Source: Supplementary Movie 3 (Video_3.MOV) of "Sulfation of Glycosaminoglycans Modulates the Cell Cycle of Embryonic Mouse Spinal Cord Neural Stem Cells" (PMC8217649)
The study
The authors culture neural stem/progenitor cells from the spinal cord of E15.5 wild-type SV129 mouse embryos with EGF or FGF2, with or without sodium chlorate (blocks sulfation), and track single cells and their progeny.

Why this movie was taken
By file number and text, this is the untreated FGF2 condition (no chlorate); no condition label is visible in the frames supplied. Cells dissociated from neurospheres grow on poly-D-lysine and laminin with FGF2 and heparin. Right: phase contrast, no fluorescent marker; red numbers appear to mark the tracked cells. Left: lineage tree of the tracked family, with matching numbers and a vertical time axis (12h, d1, 36h and so on); it is blank in the first frame. Images were acquired every 5 min for at least 90 h; the movie has 110 frames, so it is presumably subsampled. It plays at five frames per second. Spatial scale not given for the movie.

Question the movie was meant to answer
When do individual progenitors and their descendants divide in FGF2, how do sibling cells compare in timing, and what happens to cell density?

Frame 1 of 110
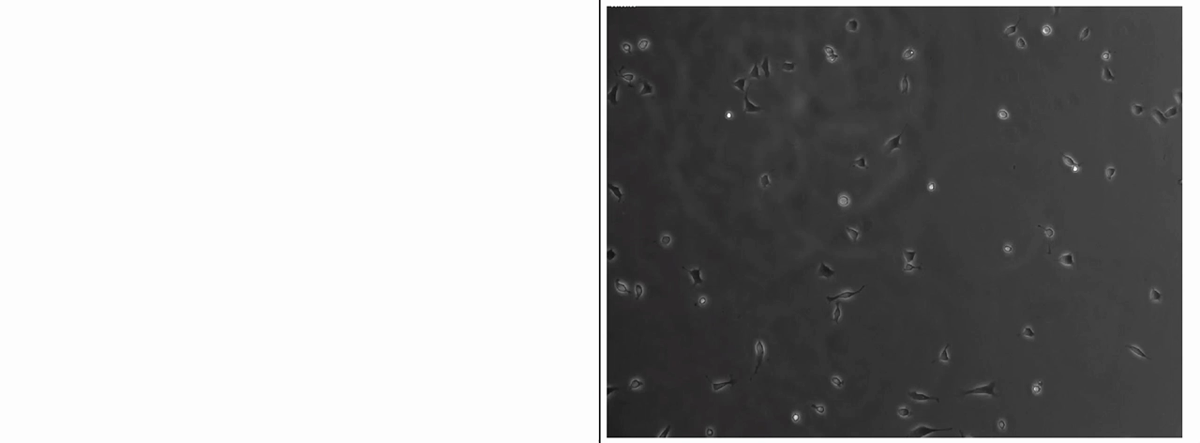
These are neural stem and progenitor cells from the E15.5 mouse spinal cord, dissociated from neurospheres so that each cell, now largely separated from its neighbours, can found a traceable family. Laminin gives their integrins a foothold and FGF2 drives proliferation. From other work, FGF2 signals best when sulfated heparan sulfate, or added heparin as here, joins it to its receptor and promotes ERK signalling and entry into S phase, although part of heparin's benefit may be that it protects FGF2 from degradation (PMC6924264). Chlorate would deplete the cells' own sulfated chains; this movie, apparently the untreated FGF2 condition, shows the baseline: how long founders take to divide, whether sisters keep similar cycle times, and how fast the population fills the dish.

At the start the culture is sparse, with about seventy cells, mostly single or in small groups, covering roughly 8% of the substrate. Attachment is under way but uneven: some cells are already flattened, phase-dark and angular or bipolar with short processes, while others remain round and phase-bright. The round cells are probably still settling, though a single phase-contrast frame cannot exclude mitosis, and the smallest, brightest bodies may be dying cells or debris. Close pairs could be recent sisters or chance neighbours. No division has been recorded, and the lineage tree is empty.

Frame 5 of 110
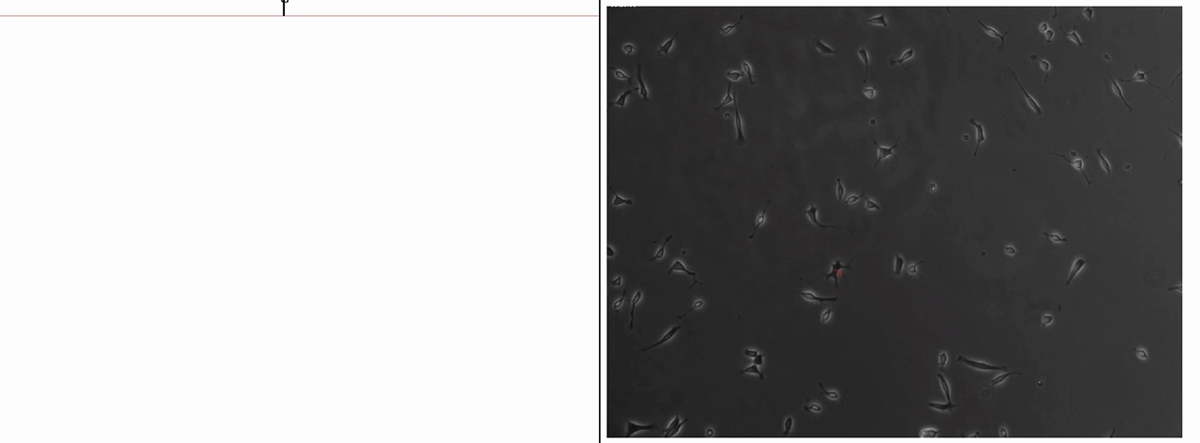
The progenitors are now completing attachment and becoming migratory: most of the bright round cells have flattened, and many are elongated or bipolar with longer processes. Most were therefore settling, but not all: the largest bright round cell of the first frame split within an hour into two cells that became bipolar and moved apart, so it was in mitosis. Integrin binding to laminin probably drives actin-based protrusion, with FGF2 possibly adding to motility. The cells shift position and extend and withdraw processes between frames, and two elongated neighbours that met end to end have already parted, so proximity is a poor guide to kinship. A few small cells barely move or spread, perhaps poorly attached or dying.

The tracked founder stays near its starting place as a compact cell with several short processes. Its lineage line lengthens without branching, so it is still in its first observed cycle. Elsewhere, an untracked bipolar cell below it drew in its processes, rounded up brightly and within an hour was replaced by two small dark daughters, joined by a passing neighbour. Density has changed little, as expected after about 3 h.

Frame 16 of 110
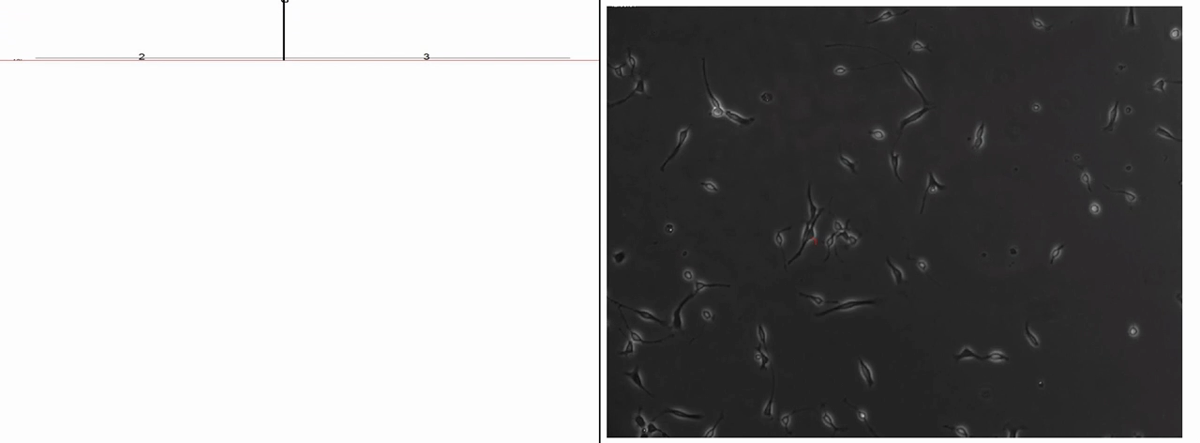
The founder is still in its first observed cycle but seems about to divide. At about 12.5 h it remains a single cell, flat and process-bearing, at the end of an unbranched line; labels 2 and 3 have just entered the tree beneath it, waiting for a fork. Its own birth was not recorded, so whatever time it takes will be a minimum cycle length. Migration has brought it into a loose cluster, where it touches several neighbours, so the lineage tree is better evidence of kinship than the crowd beside the marker.

Other progenitors are cycling, out of step with one another: a bipolar cell rounds into a bright doublet, probably in cytokinesis, and within an hour two spreading cells lie there and move apart. Nearby, a small cell retracts its process, rounds and leaves a shrunken dark remnant, probably by apoptosis, though detachment could look similar. Another stays round for three frames, about 2 h, longer than mitosis seems to last here, suggesting poor attachment or stress. Overall density has not clearly risen, with about 9% of the substrate covered, so loss and migration out of the field may be offsetting early divisions.

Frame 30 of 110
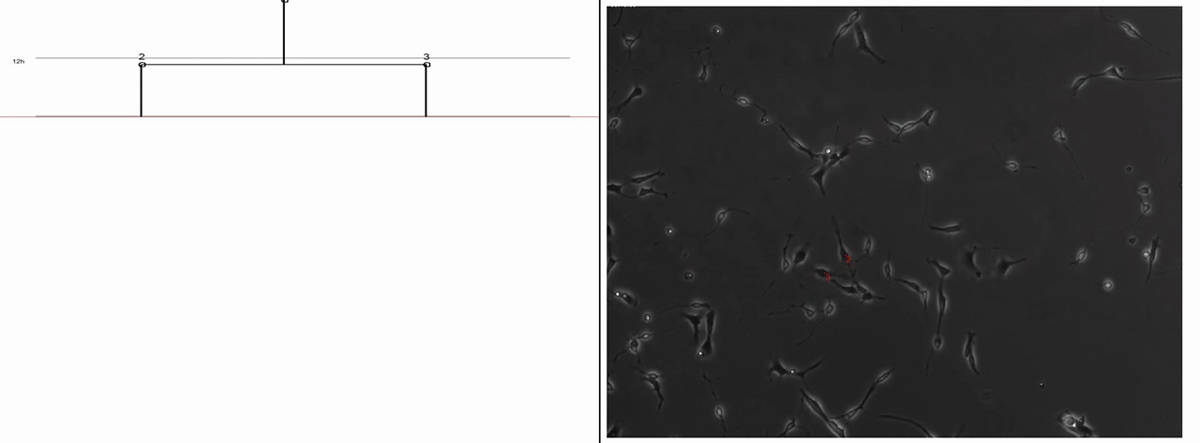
The founder has divided, and its daughters, cells 2 and 3, are in interphase, growing and migrating towards their next division. At about 13.3 h the flat founder became a bright, round doublet, caught in a single frame, and less than an hour later both daughters were flat again, consistent with rapid rounding for mitosis and renewed adhesion to laminin. Their lines reach the one-day mark unbranched, about 11 h after birth.

The sisters separate along a chain of neighbours, come back almost into contact, part and meet again, so they remain in one neighbourhood without being fixed to each other. Transient contacts and repeatedly remodelled processes suggest exploratory, actin-driven migration on laminin, probably during G1 and S phase, though phase contrast cannot show cycle stage.

Elsewhere, occasional phase-bright doublets may be dividing cells, while small, very bright bodies suggest death. Density has barely risen, from about 9% to 10–11% of the substrate covered, consistent with slow cycling plus some loss.

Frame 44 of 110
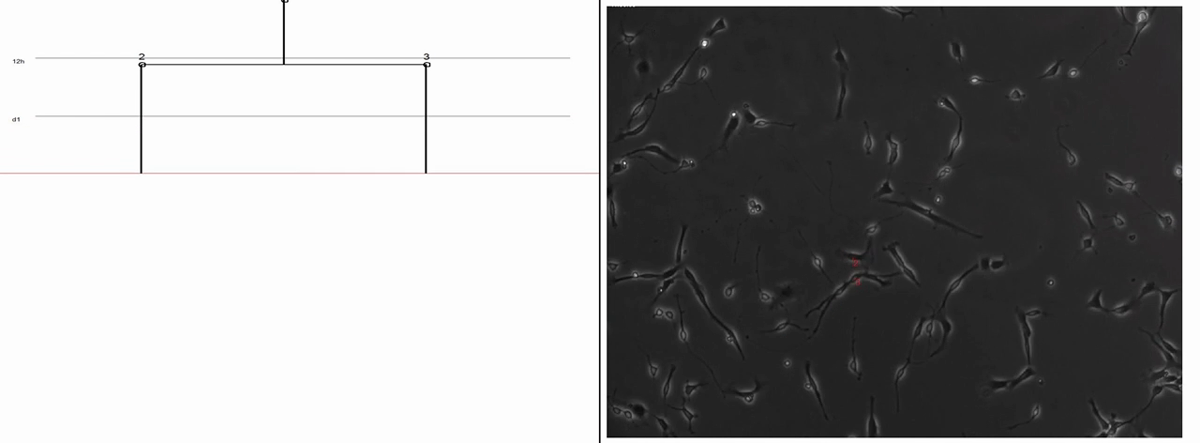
Cells 2 and 3 are still in the cycle they began at about 13 h: both lines run unbranched almost to 36 h, so each has gone over 22 h without dividing. The founder's roughly 13 h wait was therefore probably only the tail of its cycle. Both sisters remain flattened and phase-dark. Cell 2 stays near one spot, while cell 3 moves away, returns, and stretches into a long, process-bearing shape before ending beside its sister, so the two differ in motility while matching so far in timing.

Other progenitors are dividing: between the sisters, an untracked cell was large, round and bright in one frame and gone from that form in the next, as expected of mitosis. A nearby flat cell became granular and faint but stayed attached, so it may be stressed or simply spread very thin. Small bright cells with long, thin processes persist alongside the flat ones. They may be committed to a neuronal fate, but in similar cultures FGF2-treated progenitors themselves have bright bodies with slender processes, and few cells become neurons (PMC6078350). Density has begun to rise: cells cover about 15% of the substrate against 10–11% at one day, partly through spreading, and number roughly ninety.

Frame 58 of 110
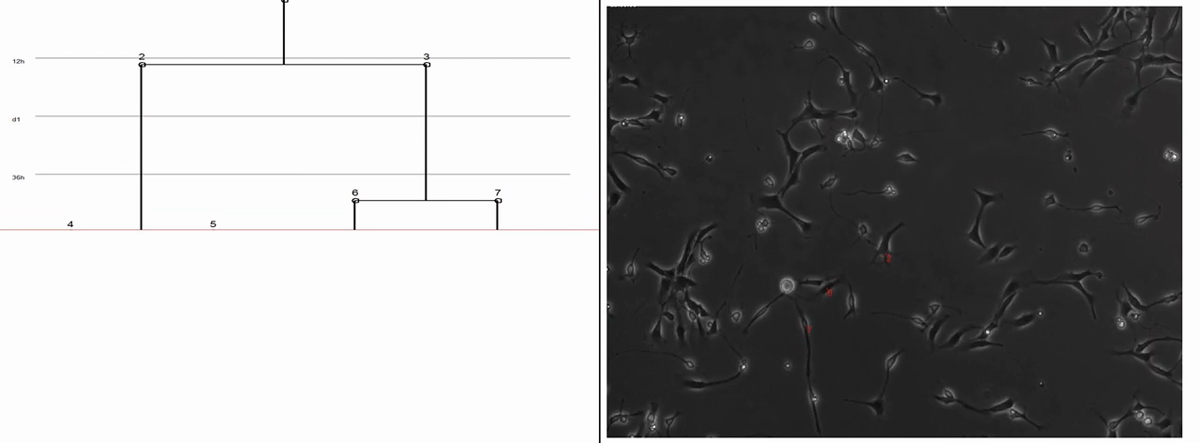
Cell 3 has divided while its sister, cell 2, has not, so the sisters' matched timing breaks here. The fork to cells 6 and 7 falls at about 41 h, giving cell 3 a complete cycle of roughly 28 h. Cell 2 is still flattened and unbranched at about 47 h, 34 h after birth. Labels 4 and 5 at the growing edge of the tree suggest it divides soon, as 6 and 7 also appeared just before their fork. Sisters inherit similar cell-cycle regulators, but differing growth or mitogen signalling could shift when each commits to S phase; phase contrast cannot tell which.

Cells 6 and 7 start as compact neighbours, then separate within hours: 7 elongates into a long, process-bearing cell while 6 moves toward cell 2. The granular flat cell persisted throughout, and a large, bright round cell now occupies its place, so it was probably a viable, very thinly spread progenitor that is entering mitosis. Flat cells increasingly form chains, and density is clearly higher, with about 19% of the substrate covered against 15% half a day earlier.

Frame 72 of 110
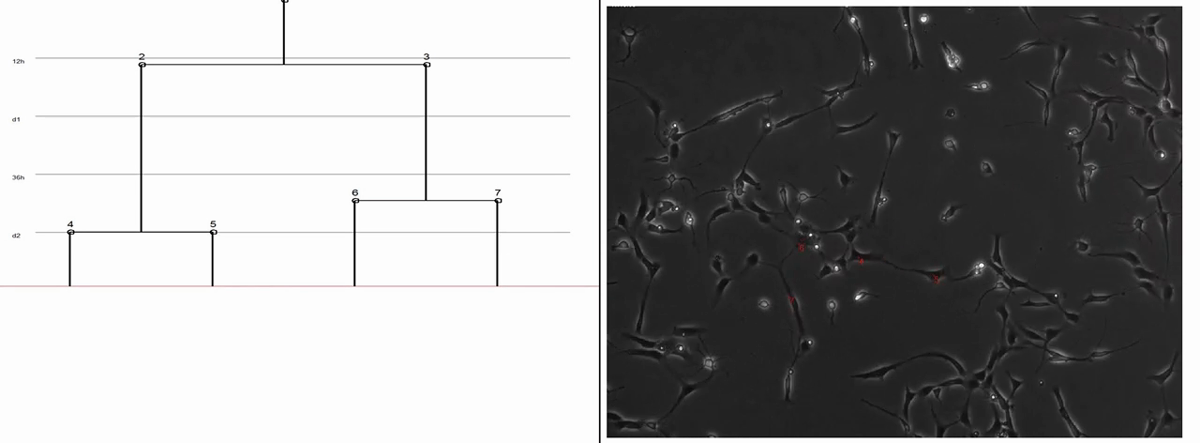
Cell 2 has now divided, so all four grandchildren of the founder exist and are in interphase. The fork to 4 and 5 falls almost on the two-day line, giving cell 2 a cycle of about 34.5 h against its sister's 28 h. Both sisters therefore kept proliferating but entered mitosis about 6.5 h apart; G1 length is the likeliest source, though phase contrast cannot show it.

Cells 4 and 5 appear as compact, phase-dark neighbours, then spread, staying close as they migrate before stretching apart along a shared chain. Cells 6 and 7 re-approach and part again, 7 becoming long and slender. At about 59 h, none has divided, 11 and 18 h after birth.

The round cell beside 6 was replaced by flat cells within an hour, supporting mitosis, and others round up briefly elsewhere. Small bright bodies gather around 6, perhaps fragments of a dying neighbour. Flat cells join into longer chains, but density rises little, from about 19% to 22% of the substrate covered, and wide open areas remain.

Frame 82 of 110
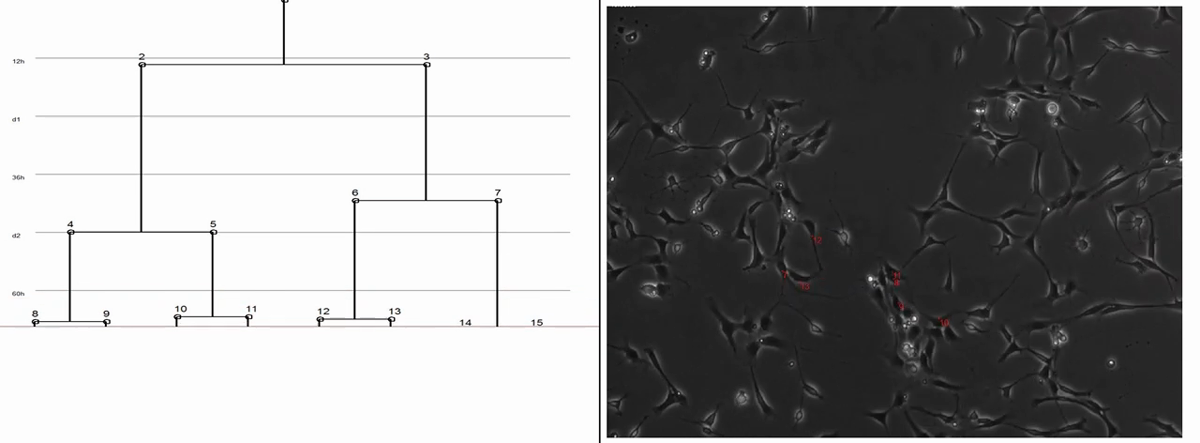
Three of the four grandchildren have divided almost together, and their cycles are shorter than their mothers'. By the tree, 5 divides at about 65.5 h, 6 at 66 h and 4 at 66.5 h. Sisters 4 and 5 therefore took about 18.5 and 17.5 h, against 34.5 h for their mother, while 6 took about 24.5 h. Cell 7 is still unbranched after 26 h, though labels 14 and 15 suggest it divides soon. A slow mother has produced fast, well-matched daughters, so cycle length was not simply inherited. In other cell types, sisters also match while mother and daughter cycles correlate weakly, perhaps because a cell that grows large during a long cycle leaves daughters that reach dividing size sooner (PMC7018508). Here 2 may have passed on such growth, or mitogen-induced cyclin D that shortened G1; adaptation to culture could also contribute.

Cell 6 goes from flat to round and bright within about an hour, and 5 is caught similarly rounded at division. Less than 2 h later their daughters are spread: 12 and 13 apart near 7, and 10 separated from 11, which lies beside cousin 8. The bright bodies once around 6 stayed behind when it moved, so they were not its own. Density is modestly higher.

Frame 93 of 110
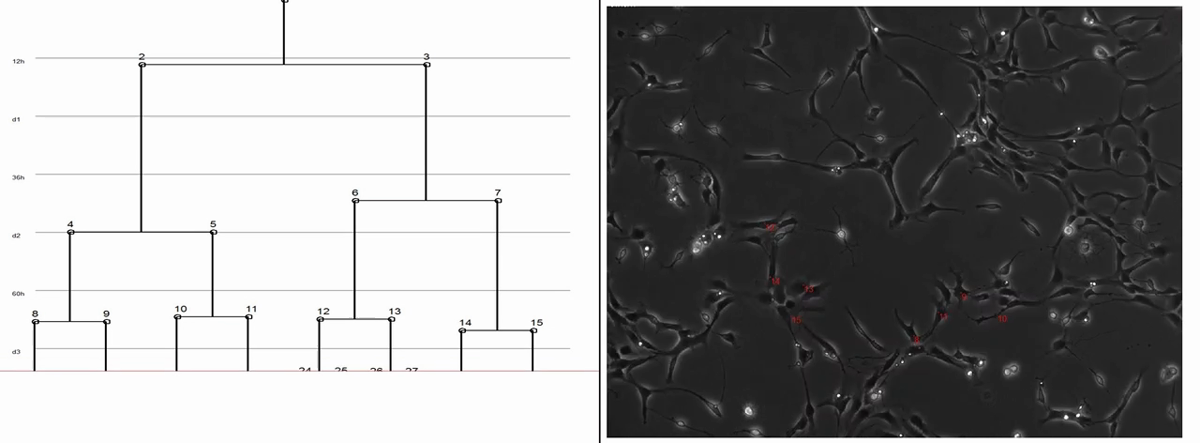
Cell 7 has divided, completing the founder's third round of division, so all eight great-grandchildren are present. The fork to 14 and 15 falls at about 68 h, giving 7 a cycle of about 27 h against 24.5 h for its sister 6. Both remain slower than cousins 4 and 5, so timing is closer within each sister pair than between pairs, consistent with (but not proof of) regulators inherited from a shared mother.

At about 77 h no great-grandchild has visibly divided, but labels 24 to 27 entering the tree suggest 12 and 13 are about to, only about 12 h after birth. If so, they will have halved their mother's cycle, probably by shortening G1.

Cells 14 and 15 separate quickly: 14 moves up beside 12, then back toward 15, while 13 and 15 stay close. Migration thus mixes cousins. A small bright cell with thin processes beside 12 barely moves, perhaps a neuron-like, non-cycling cell. Elsewhere flat cells join into a denser network, but open substrate remains.

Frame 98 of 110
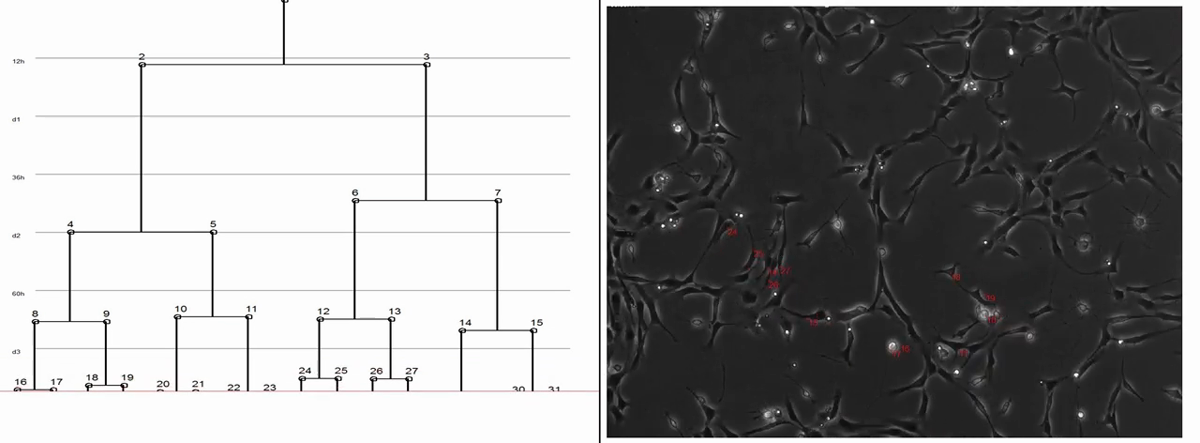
The family's fourth round of division has begun, with cycles now shortened to about 12 to 14 h. The predicted divisions of 12 and 13 both occur at about 78 h, roughly 12 h after birth and half their mother's cycle. Sisters 9 and 8 follow at about 79.5 and 80.3 h, after some 13 and 14 h. Timing therefore stays close within sister pairs, although the quicker pair comes from the slower mother, 6. Shorter G1 after sustained FGF2 signalling is the likeliest cause, but phase contrast cannot show it.

Cell 8 goes from flat to bright and round in under an hour as its fork appears, and 10 seems to be rounding nearby; labels suggest 10, 11 and 15 are next. The new daughters are quickly motile: 24 leaves along a neighbouring chain, while 25, 26 and 27 elongate beside 14. The bright, thin-processed cell nearby has not divided, consistent with a non-cycling state. Despite this burst, wide gaps remain.

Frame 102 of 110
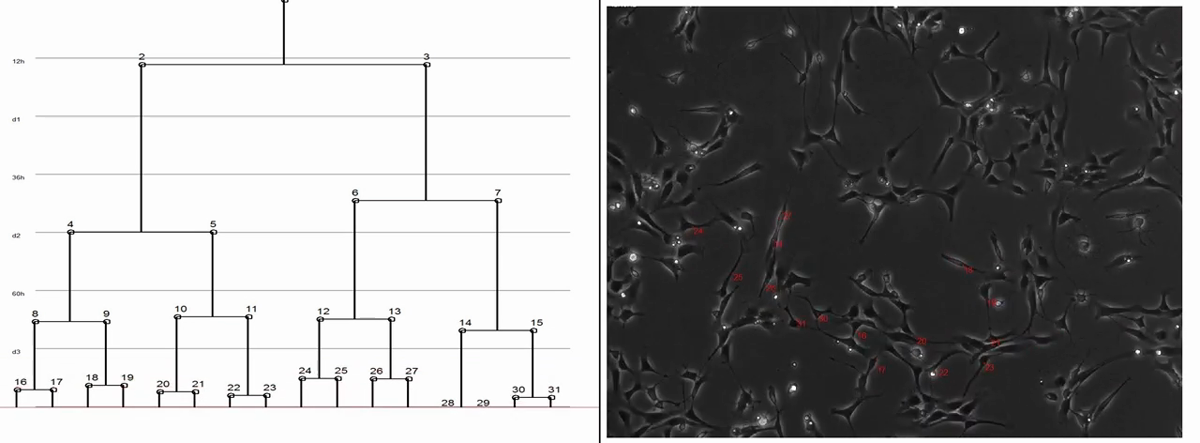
The fourth round of division is now complete except for cell 14. By the tree, 10 divides at about 81 h, 11 at 81.7 h and 15 at 82.2 h, after cycles of roughly 15.5, 16 and 14 h. Sisters 10 and 11 are again closely matched, but 14 is still unbranched at about 84 h, already 2 h behind its sister, so sibling synchrony is a tendency rather than a rule. Labels 28 and 29 suggest 14 divides soon.

The rounding near 10 was indeed mitosis: 20 and 21 appear there as adjacent slender cells. Flat 11 gives way to a bright, compact cluster at 22 and 23, and within about an hour 23 is flat again, probably as its integrin adhesions reform on laminin.

Daughters disperse quickly: 16 leaves 17 and approaches 30, a cousin from the other half of the tree, while 20 and 21 stretch into one chain. Fifteen family members remain, yet broad open substrate persists, partly because migration keeps gathering cells into chains.

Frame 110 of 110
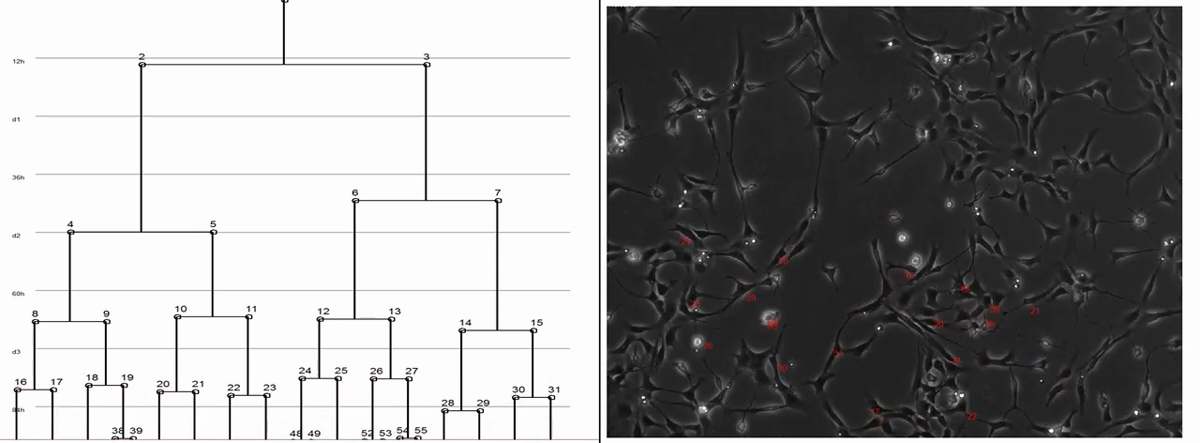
The family begins a fifth round of division just as the recording ends, with its shortest cycles yet. Cell 14 first completes the fourth round at about 85 h, roughly 16.5 h after birth and 2.7 h behind its sister 15. Its daughters 28 and 29 start in a compact cluster with their cousins, then spread and migrate along one chain. At about 90.5 h, 19 and 27 fork after some 11 and 12 h.

Within the last hour 27 goes from flat to large, bright and round, and its sister 26 also rounds up; labels suggest 26 and the still-flat 24 divide next. Cycles have thus fallen from about 28–34.5 h to 11–12 h, probably mainly through shorter G1, though the latest values favour the fastest cells because slower ones are still unfinished. A fall with generation is not peculiar to this family: tracked E15 spinal cord progenitors in FGF2 averaged 23 h in their second generation and 15 h in their third (PMC6078350).

One founder has produced 18 cells, while the field has gone from about seventy cells to somewhat over two hundred and from 8% to 37% of the substrate covered. This family is therefore probably unusually proliferative; slow or non-cycling cells, death and emigration probably limit growth elsewhere.

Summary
Embryonic spinal cord progenitors attach to laminin, spread and become motile, while FGF2, probably helped by heparin through receptor and ERK signalling, keeps them cycling. Most round cells flattened within the first few hours; a few were already dividing. The founder divided at about 13 h, and its daughters 3 and 2 at 41 and 48 h. Their four daughters divided at 65.5–68 h, and all eight great-grandchildren at 78–85 h. At about 90.5 h, cells 19 and 27 began a fifth round, leaving 18 living family members. Complete cycles fell from 28–34.5 h to 17.5–27 h, then 12–16.5 h, with the first fifth-round cycles at 11–12 h. Dividing cells that were caught rounded, including the founder, usually stayed so for about an hour or less (one frame), then spread again, and their daughters dispersed quickly and mixed with cousins. Other cells divided out of step, some seemed to die, and flat cells joined into chains and loose networks. G1 shortening probably drove the acceleration, but phase contrast cannot show this.

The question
Divisions came in increasingly rapid rounds, as the tree in frames 30, 72, 93 and 110 shows. Sibling timing was usually close: six of seven complete sister pairs divided within 3 h of each other, and 12 and 13 almost together, but 2 and 3 differed by about 6.5 h. Differences between cousin pairs were sometimes larger, as with 4/5 against 6/7 (frame 93). Density rose from about seventy separate cells covering 8% of the substrate to a network of somewhat over two hundred covering 37% (frames 1 and 110), without confluence; it was nearly flat for the first day and then climbed steadily. The movie answers timing clearly for this family, but only partly for the population: one lineage was traced, and migration and death went uncounted. On its own, without a chlorate comparison, it says nothing about sulfation.

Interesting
First, cycles shortened with each generation, and the slower first-generation daughter, 2, had the faster daughters. Other tracked E15 spinal cord progenitors also sped up, from 23 h to 15 h between their second and third generations in FGF2 (PMC6078350), so the shortening is firm and probably general, although the last values here favour fast cells. Its cause is a guess: recovery from dissociation, or mothers passing on growth or cyclin D. Weak mother–daughter but strong sister correlation is known elsewhere, explained by inherited size and cycle speed (PMC7018508). FUCCI and ERK reporters across many families, with conditioned-medium swaps, would test it.

Second, the family grew 18-fold with no visible loss, while the field grew three- to fourfold in number and its covered area showed no matching late acceleration. Founders may differ in proliferative capacity, and a family chosen for tracking is likely to be a vigorous one. In a similar culture deaths were far rarer than divisions (33 against 477; PMC6078350), so slow or non-cycling cells may matter more than death. I am moderately confident, since cells can leave the field and coverage is not cell number. Tracking every founder with a caspase reporter, plus EdU and βIII-tubulin staining for the thin-processed cells, would test it.

Third, flat progenitors repeatedly gathered into chains despite open substrate, suggesting that contact or deposited matrix guides migration. The pattern is clear, the mechanism speculative. N-cadherin blockade and tracking on fresh versus previously occupied laminin would separate these.

